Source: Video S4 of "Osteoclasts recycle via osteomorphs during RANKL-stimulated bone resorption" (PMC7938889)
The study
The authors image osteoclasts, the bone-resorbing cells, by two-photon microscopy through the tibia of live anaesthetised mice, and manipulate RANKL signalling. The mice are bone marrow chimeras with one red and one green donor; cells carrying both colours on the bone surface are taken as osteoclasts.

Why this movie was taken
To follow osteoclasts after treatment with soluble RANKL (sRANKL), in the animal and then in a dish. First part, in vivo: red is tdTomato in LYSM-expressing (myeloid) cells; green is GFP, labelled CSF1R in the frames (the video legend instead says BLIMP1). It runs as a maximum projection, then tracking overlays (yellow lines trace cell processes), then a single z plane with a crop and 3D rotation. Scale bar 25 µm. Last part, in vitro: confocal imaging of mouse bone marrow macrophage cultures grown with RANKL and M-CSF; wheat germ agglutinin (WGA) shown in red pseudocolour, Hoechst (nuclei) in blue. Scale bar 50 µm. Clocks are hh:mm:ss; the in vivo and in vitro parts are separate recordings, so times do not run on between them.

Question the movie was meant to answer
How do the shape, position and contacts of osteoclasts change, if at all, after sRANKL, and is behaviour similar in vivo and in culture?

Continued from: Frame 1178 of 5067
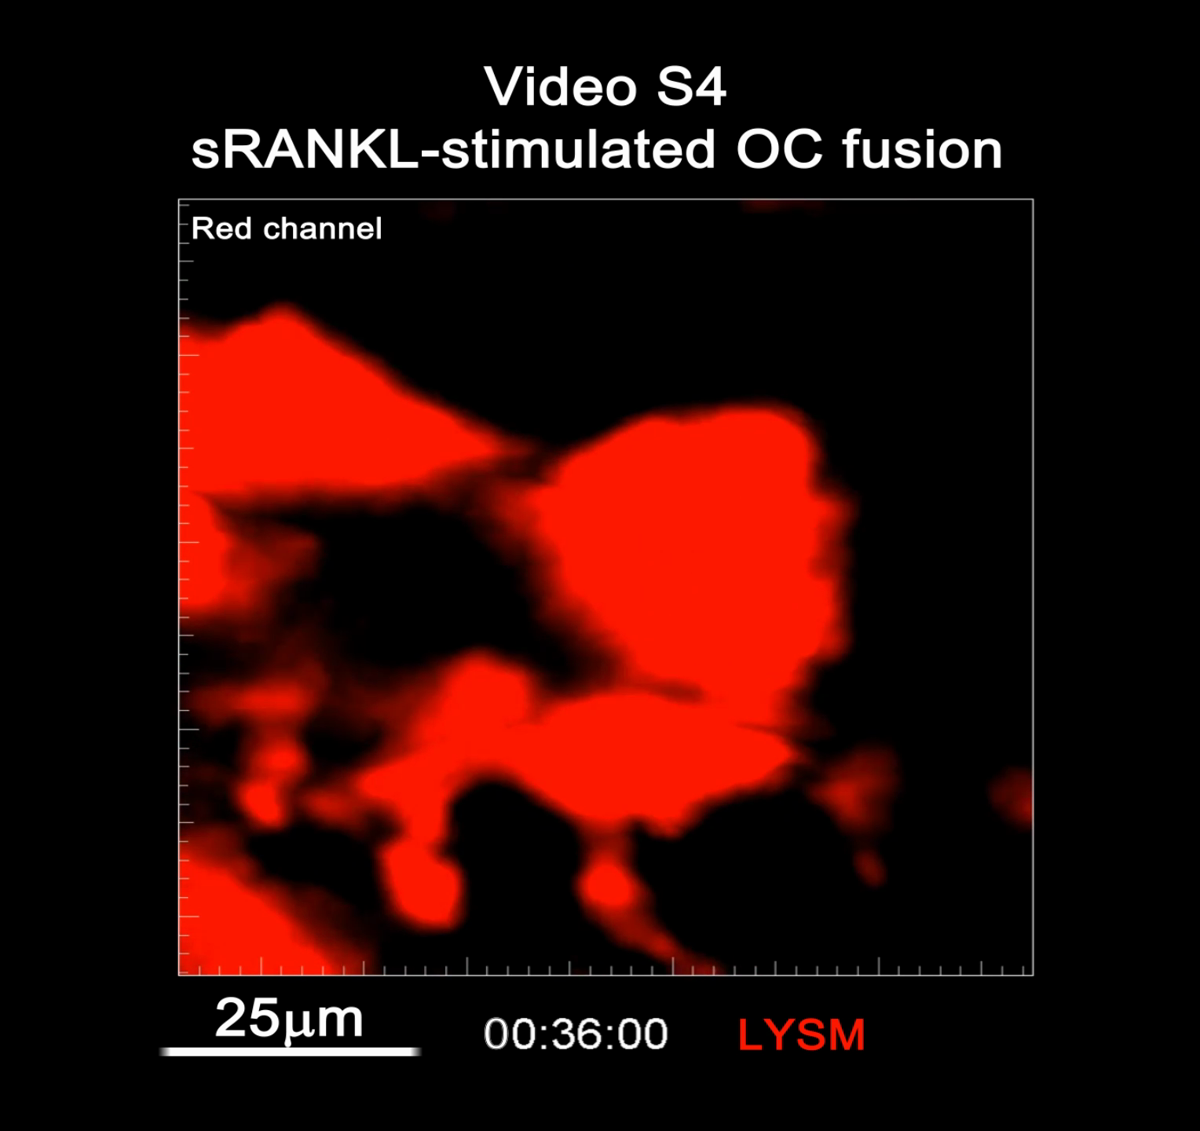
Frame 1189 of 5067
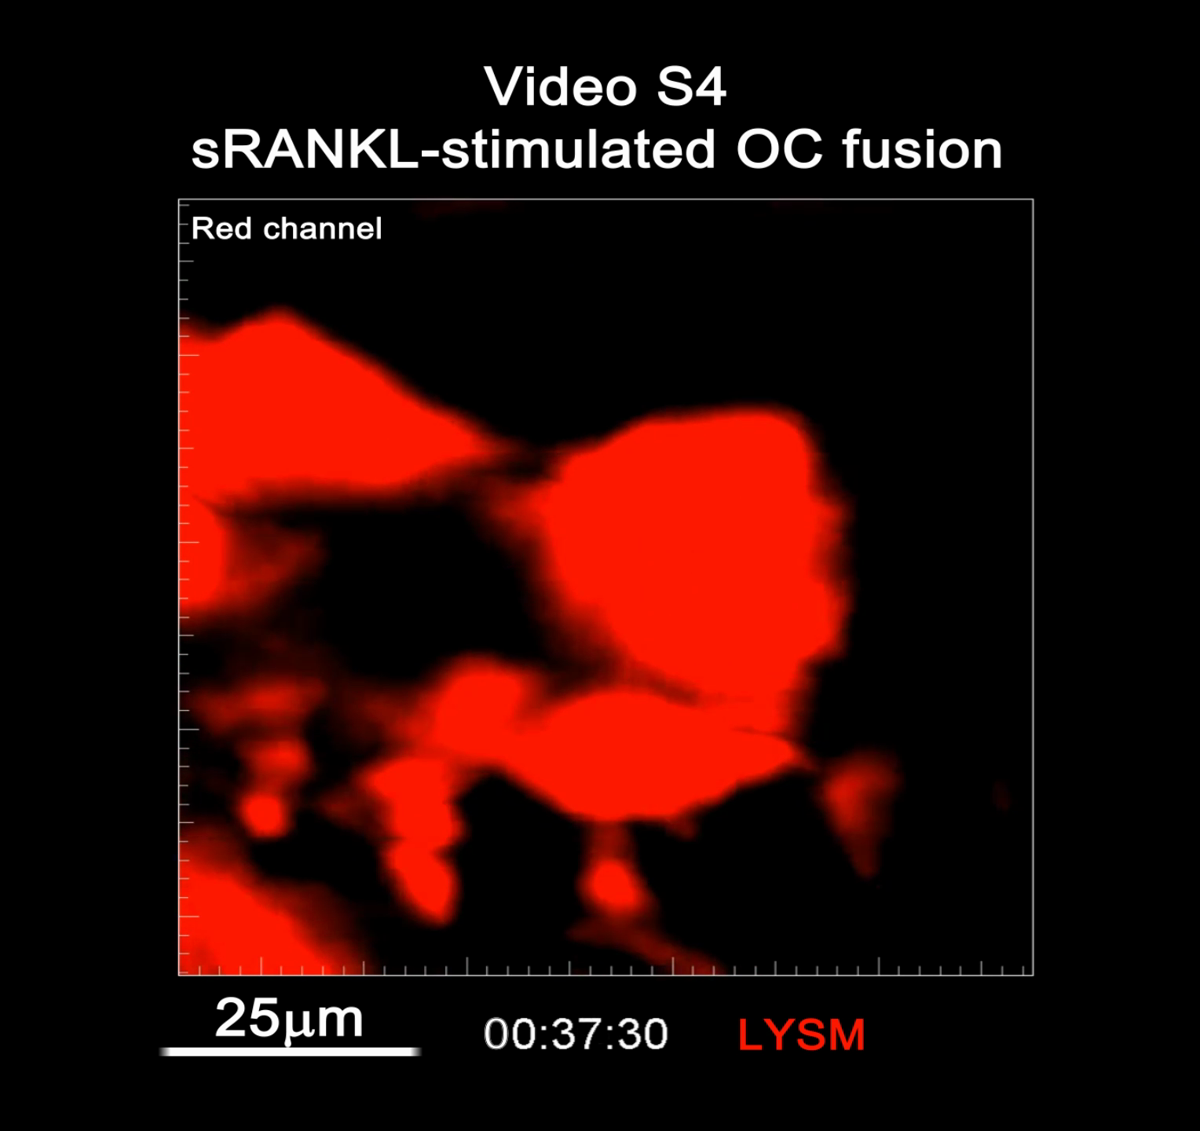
The contact between the two osteoclasts holds for another 90 seconds without clearly widening. A thin cleft still runs in from its outer edge, and the inner side keeps a faint band only partly filled by tdTomato. This fits membranes held by adhesion, with the cortex probably still intact between them, and shows that the wide bridge is not yet open.

The lower cell remodels faster in its branches than at this contact. Its foot dims and narrows where it joins the body, while the rounded bulb of 36 minutes becomes longer and tapered, with a waist between two beads. The underside process keeps its bulb, but its stalk fades and the strand beyond becomes detached in view. Local actomyosin squeezing or cytoplasm moving along these arms would give this beading. A focus change may add to it, since a small distant object also nearly vanishes, although the fragment beside the lower cell's pointed end brightens and fills out. The pointed neighbour's thin tip fades back from the upper cell, further weakening that contact.

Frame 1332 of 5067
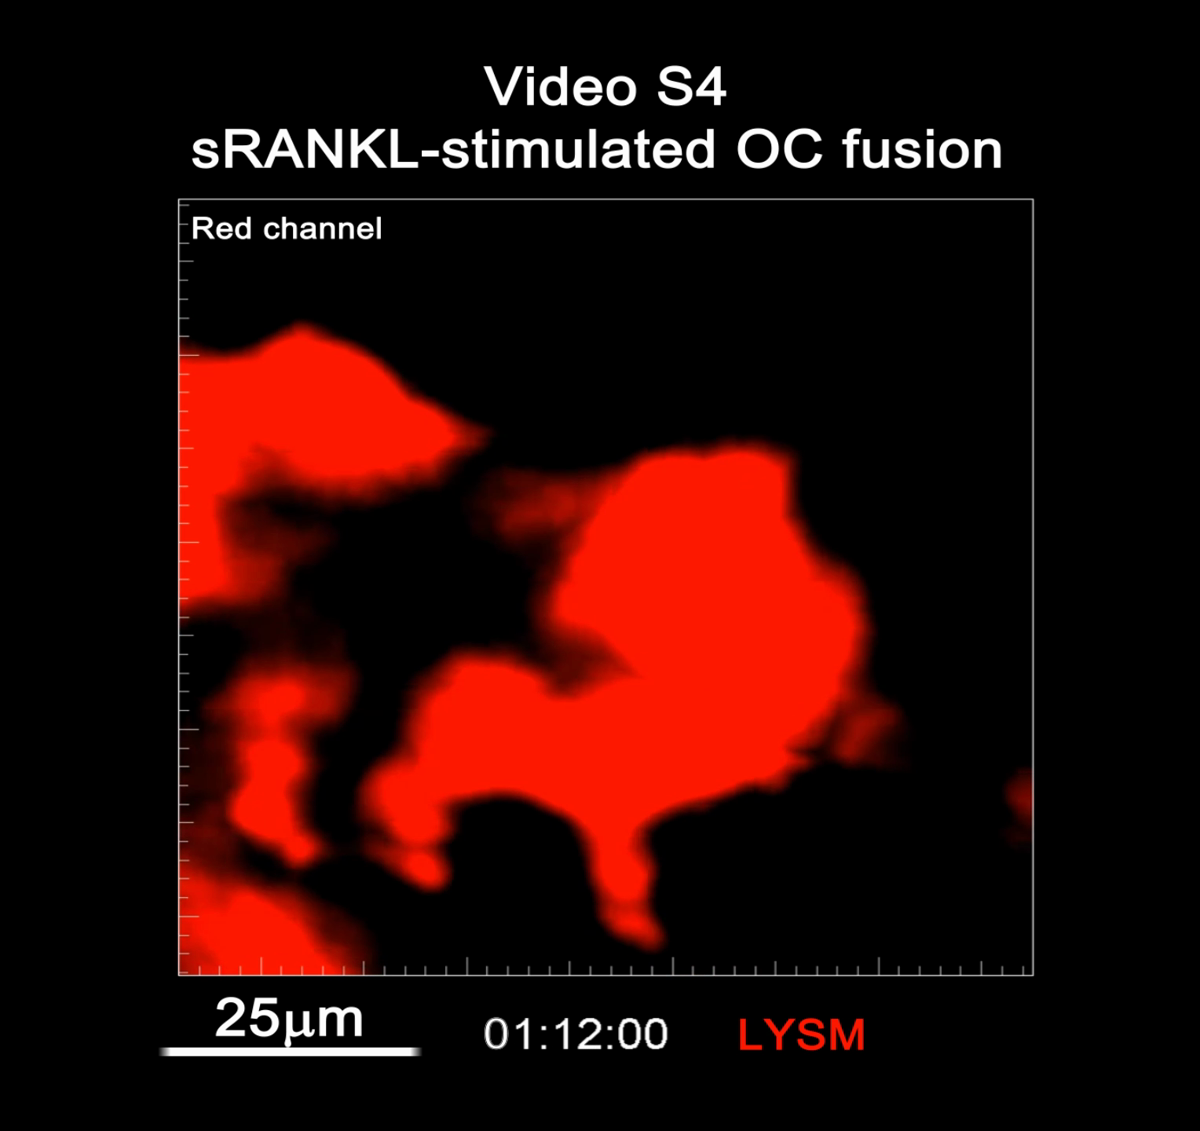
The upper osteoclast makes its second, broader contact by moving its own edge over its partner, after the first junction fails. Tracking the same interval again, the outer contact is about 6 µm wide at 43.5 minutes, but a cleft crosses the interface at 46.5 and 48 minutes. The upper cell's outer flank then bulges and drops a lobe onto the lower cell's pointed end at 51 to 54 minutes, and by 57 minutes the seam has closed over about 11 µm. It fades from this side inward, leaving an inner notch and roughly 15 to 20 µm of continuous tdTomato at 1:12:00. Actin-driven spreading probably renews adhesion over a larger area, but fusion remains unproven because saturated tdTomato could hide a membrane. In cultures of mouse osteoclasts too, brief membrane contacts precede fusion, as if the cells probe for a site (PMC3349023).

The lower cell's separate lobe blends into a smooth arch, while its underside process thickens and lengthens, then slims and shortens by 1:12:00. Cytoplasm is probably shifting between arms and body. The upper cell keeps its faint side process, but its link to the pointed neighbour has gone, so contact alone did not commit that pair to joining.

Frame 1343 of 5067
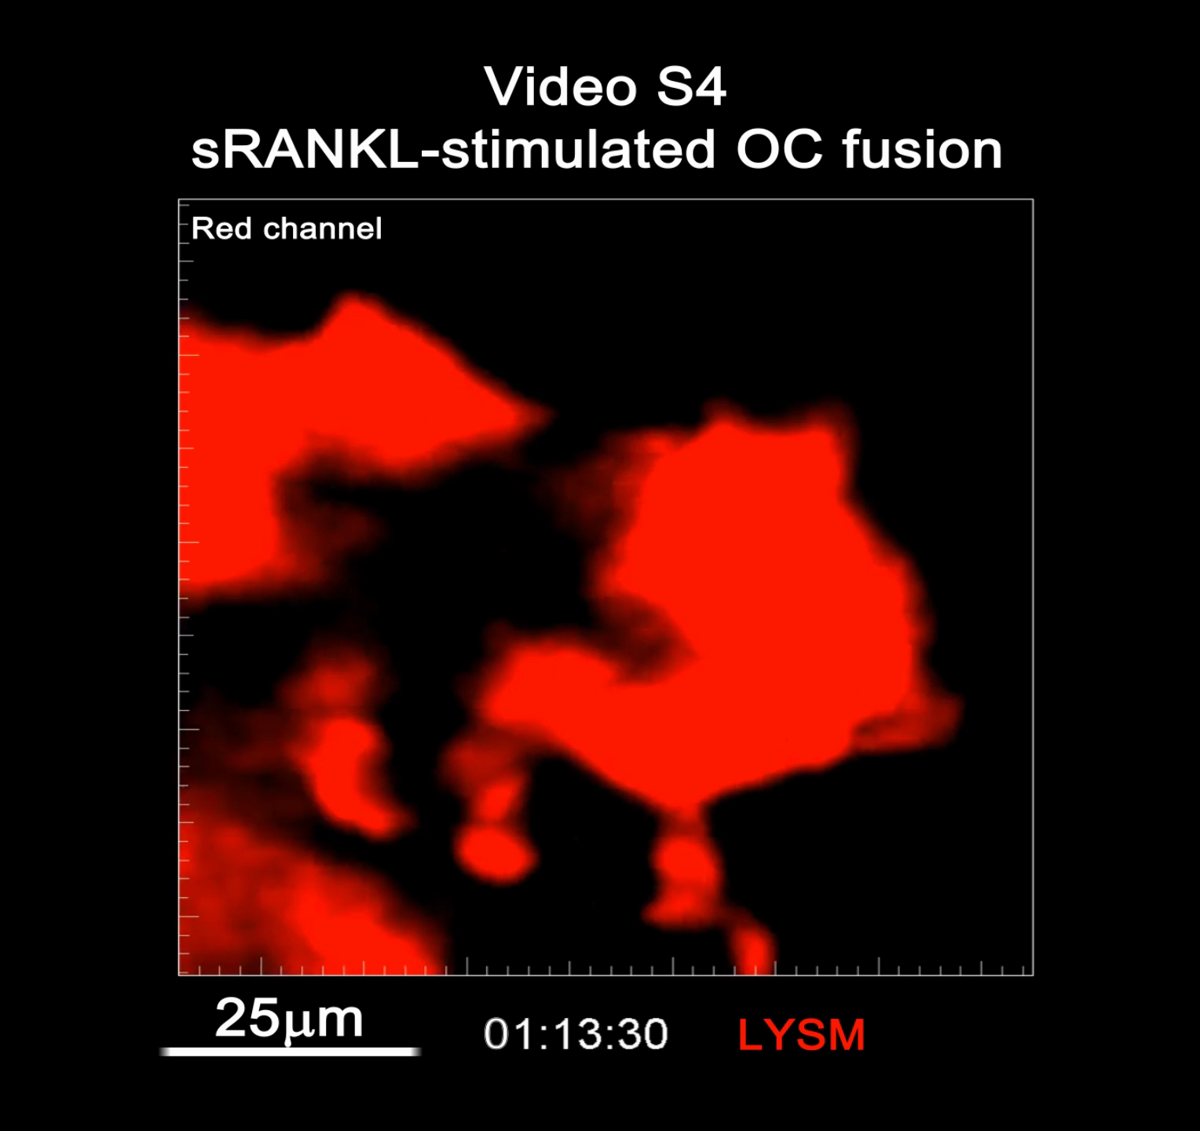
The union between the two osteoclasts stays intact, while the lower cell's two arms reorganise where they stand. tdTomato still runs unbroken across the shared border, with only the partly filled inner notch remaining, but saturation could still hide a membrane. Once the common drift of about 6 µm is removed, the foot's tip has hardly moved. It swells to a bulb about 7 µm wide as the root behind it thins and dims, and the strand to the neighbouring process disappears. Local cortical contraction could squeeze cytoplasm outward into the bulb, so this looks more like redistribution than retraction.

The underside process pinches at its base and becomes beaded, and a further segment appears beyond its old tip. The shortening I described at 1:12:00 may therefore have been partly a distal piece lying out of view. All this happens within 90 seconds, as a large cell nearby also becomes dimmer and patchier, so a depth change probably exaggerates both the thinning and the apparent lengthening.

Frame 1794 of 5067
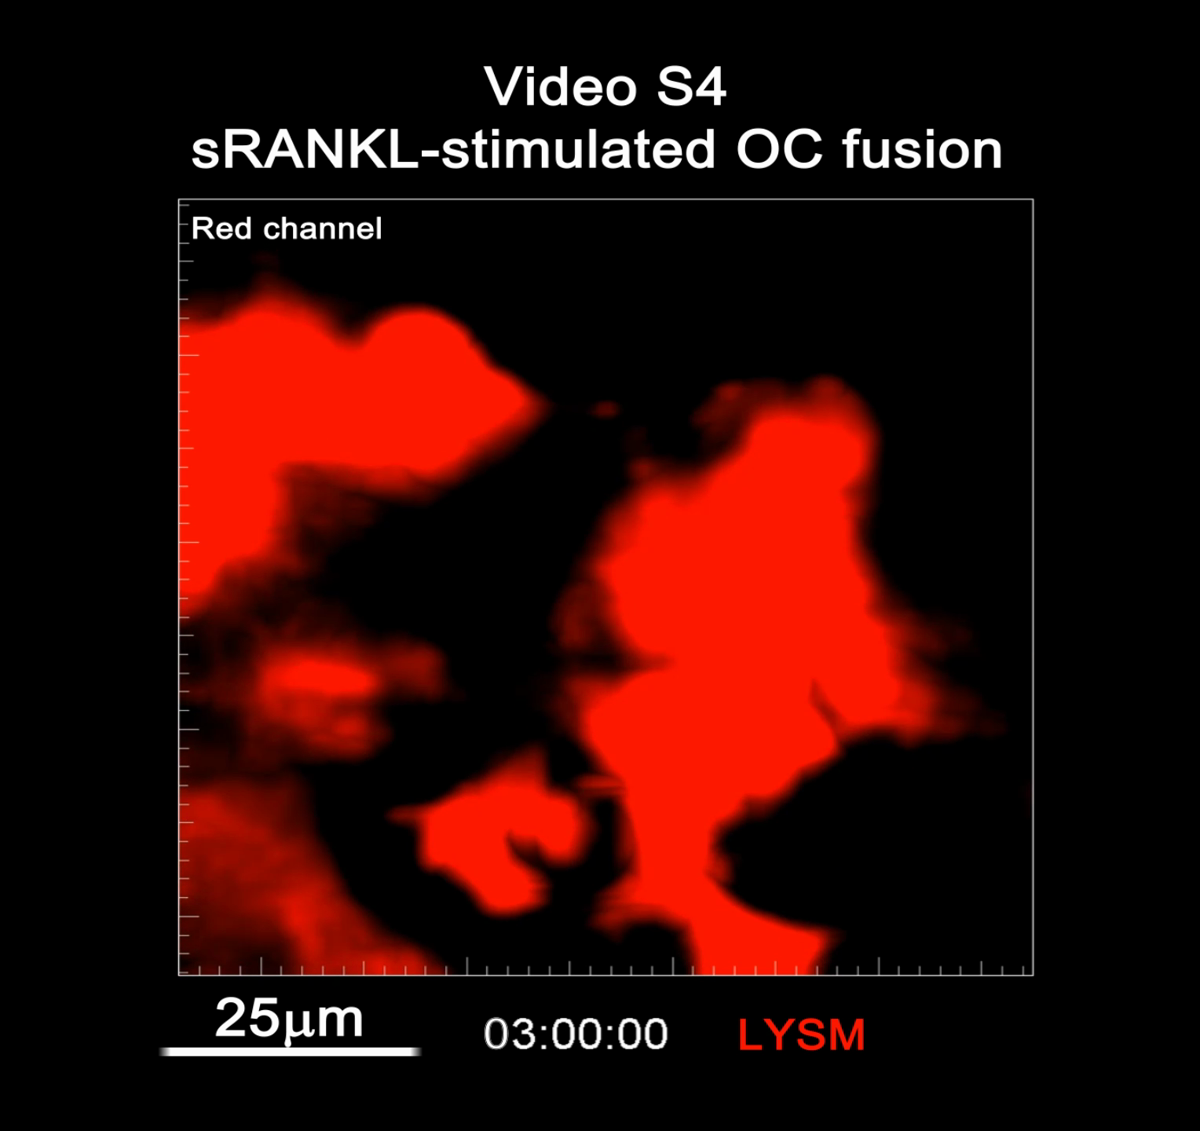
The two osteoclasts part and rejoin before the authors call them fused. A cleft crosses most of their interface at 1:31:30 and again at 1:36:00, bright tdTomato spans its middle by 1:42:00, and a single mask labelled "Fusion" covers both at 2:06:00. The junction then widens to about 17 µm near 2:30:00 and is still about 14 µm wide, with clefts on both sides, at 3:00:00. Repeated adhesion followed by a partial opening would fit, but the mask is the authors' judgement, and GFP that stays in one patch of the lower cell cannot test it.

The lower cell's foot explains the C-shaped body: its bulb spreads in place on a fading link, then becomes hooked and separate, which favours a shed piece over an arriving cell. Yet it grows to about 16 µm, so material from out of focus may contribute. The underside process thickens into a column, probably filled by cytoplasm, and a second bulb shows beside it from 2:45:00 to 2:54:00.

The pointed neighbour touches the upper cell at 2:13:30 and reaches it again with a thin process at 2:37:30 to 2:39:00, each time withdrawing; contact alone did not commit the pair. At those last two times a bright arm roughly 12 µm long also leaves the joint body's outer edge, then fades, either a brief protrusion or a passing cell.

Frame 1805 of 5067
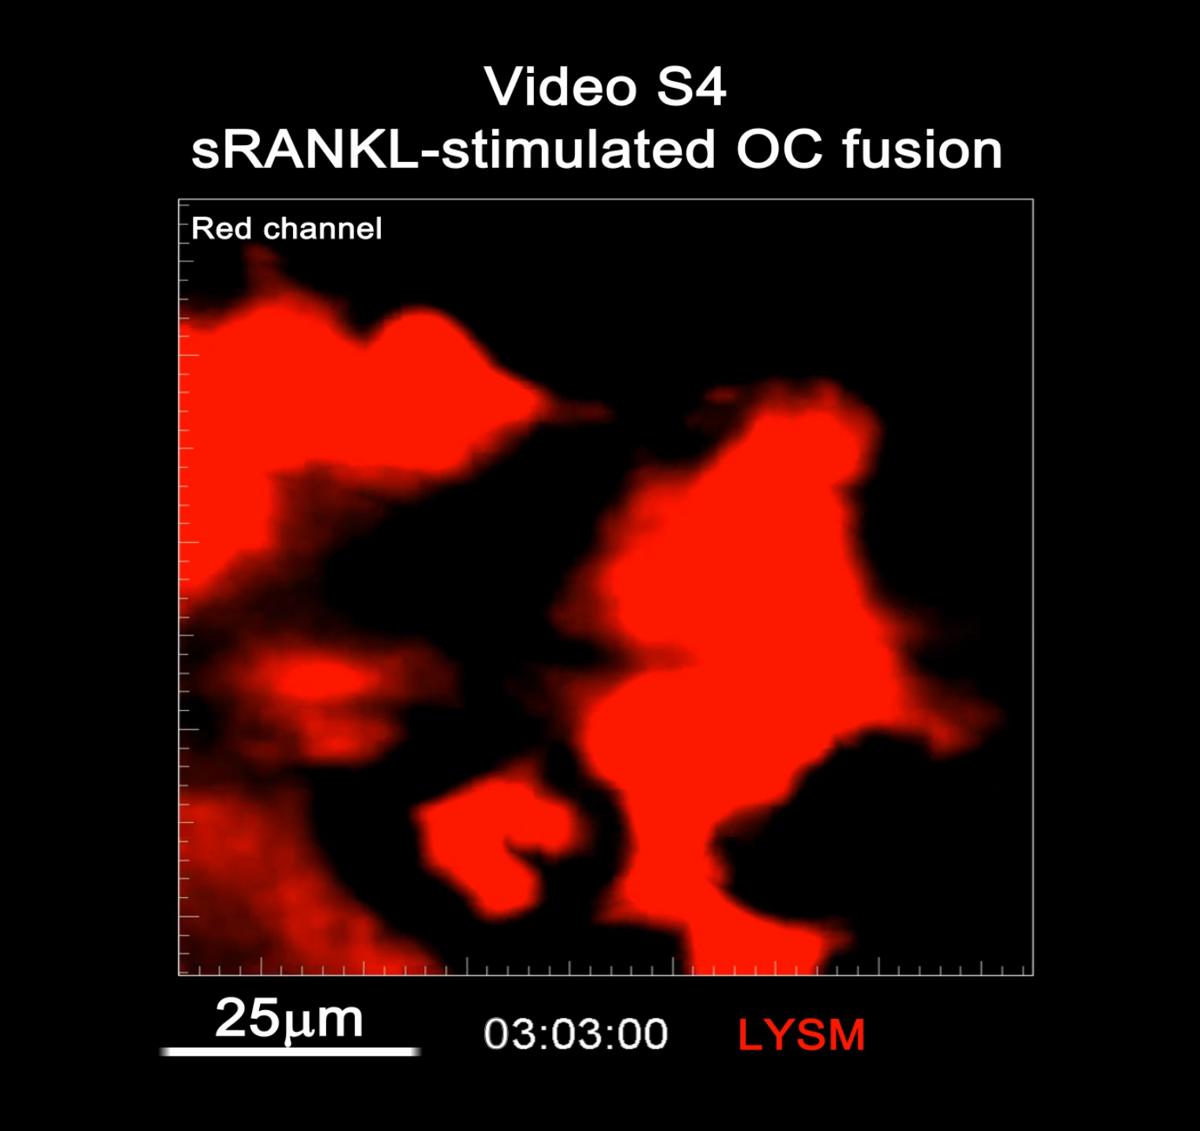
The two osteoclasts close a brief notch at the outer edge of their junction, which otherwise stays as it was. The narrow cleft, about 5 µm long, between the lower cell's pointed end and the upper cell's corner was absent at 2:57:00, shows at 3:00:00 and is gone again by 3:03:00, leaving a smooth shared edge. The bright waist changes from about 19 to 14 to 16 µm over these views, so this is a fluctuation around a lasting junction rather than a step of enlargement. The inner cleft persists, only partly filled by tdTomato. Small movements of two tightly apposed edges would do this, as would a fold at the rim of an already opened junction; saturated tdTomato cannot separate these. The cell bodies barely shift as it happens, so tissue drift is an unlikely explanation.

The upper cell's corner gathers its faint fringe into a clearer process, while the lower cell loses a small spike facing the C-shaped body. The pointed neighbour's tip connects to a formerly isolated speck, probably one thin process partly out of view, but still stops short of the upper cell.

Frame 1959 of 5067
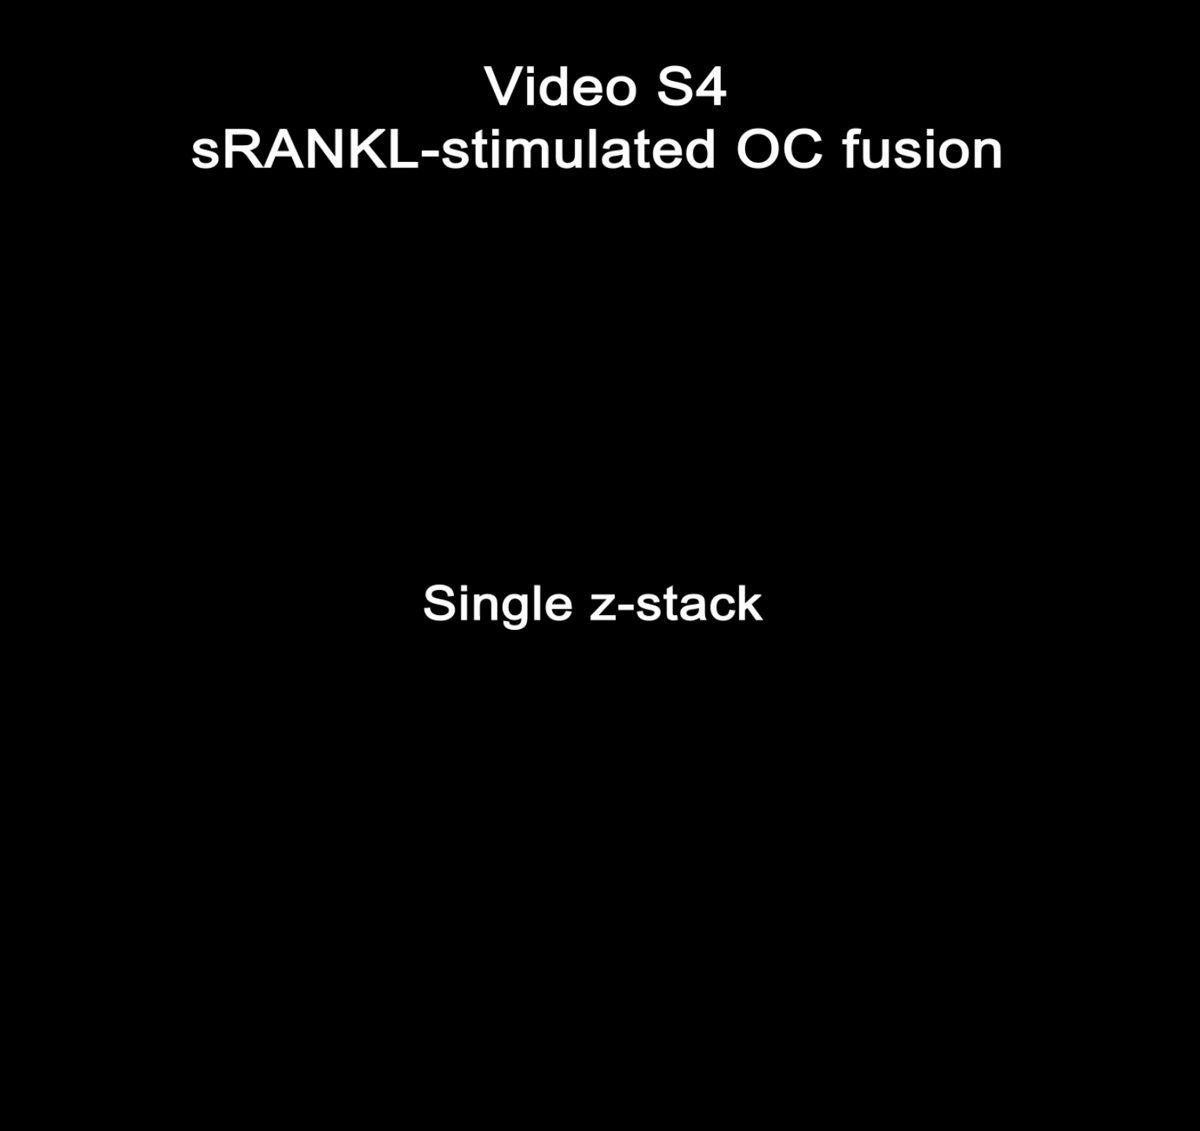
The two osteoclasts remain attached, but the junction stops enlarging and the upper cell splits its free end. A fine seam runs in from the inner side by 3:12:00. It persists and widens at its mouth by 3:46:30, leaving roughly 12 µm of bright, continuous tdTomato. A lasting waist at the same place fits firm adhesion or a restricted opening, but two fused bodies could also keep a waist, and this projection cannot exclude stacked cells.

The upper cell's flank dims gradually, then a groove separates a patchy lobe from a pointed arm by 3:37:30; cytoplasm is probably draining from thin regions as the cortex contracts, though depth could contribute. The lower cell's stalked bulb becomes a broad hook by 3:28:30, and faint tdTomato later partly fills its pocket. The pointed neighbour withdraws its thin process by 3:37:30 without joining.

The authors now turn to a "single z-stack", no cells shown yet; if it is one plane, it should test whether overlap in depth mimics continuity.

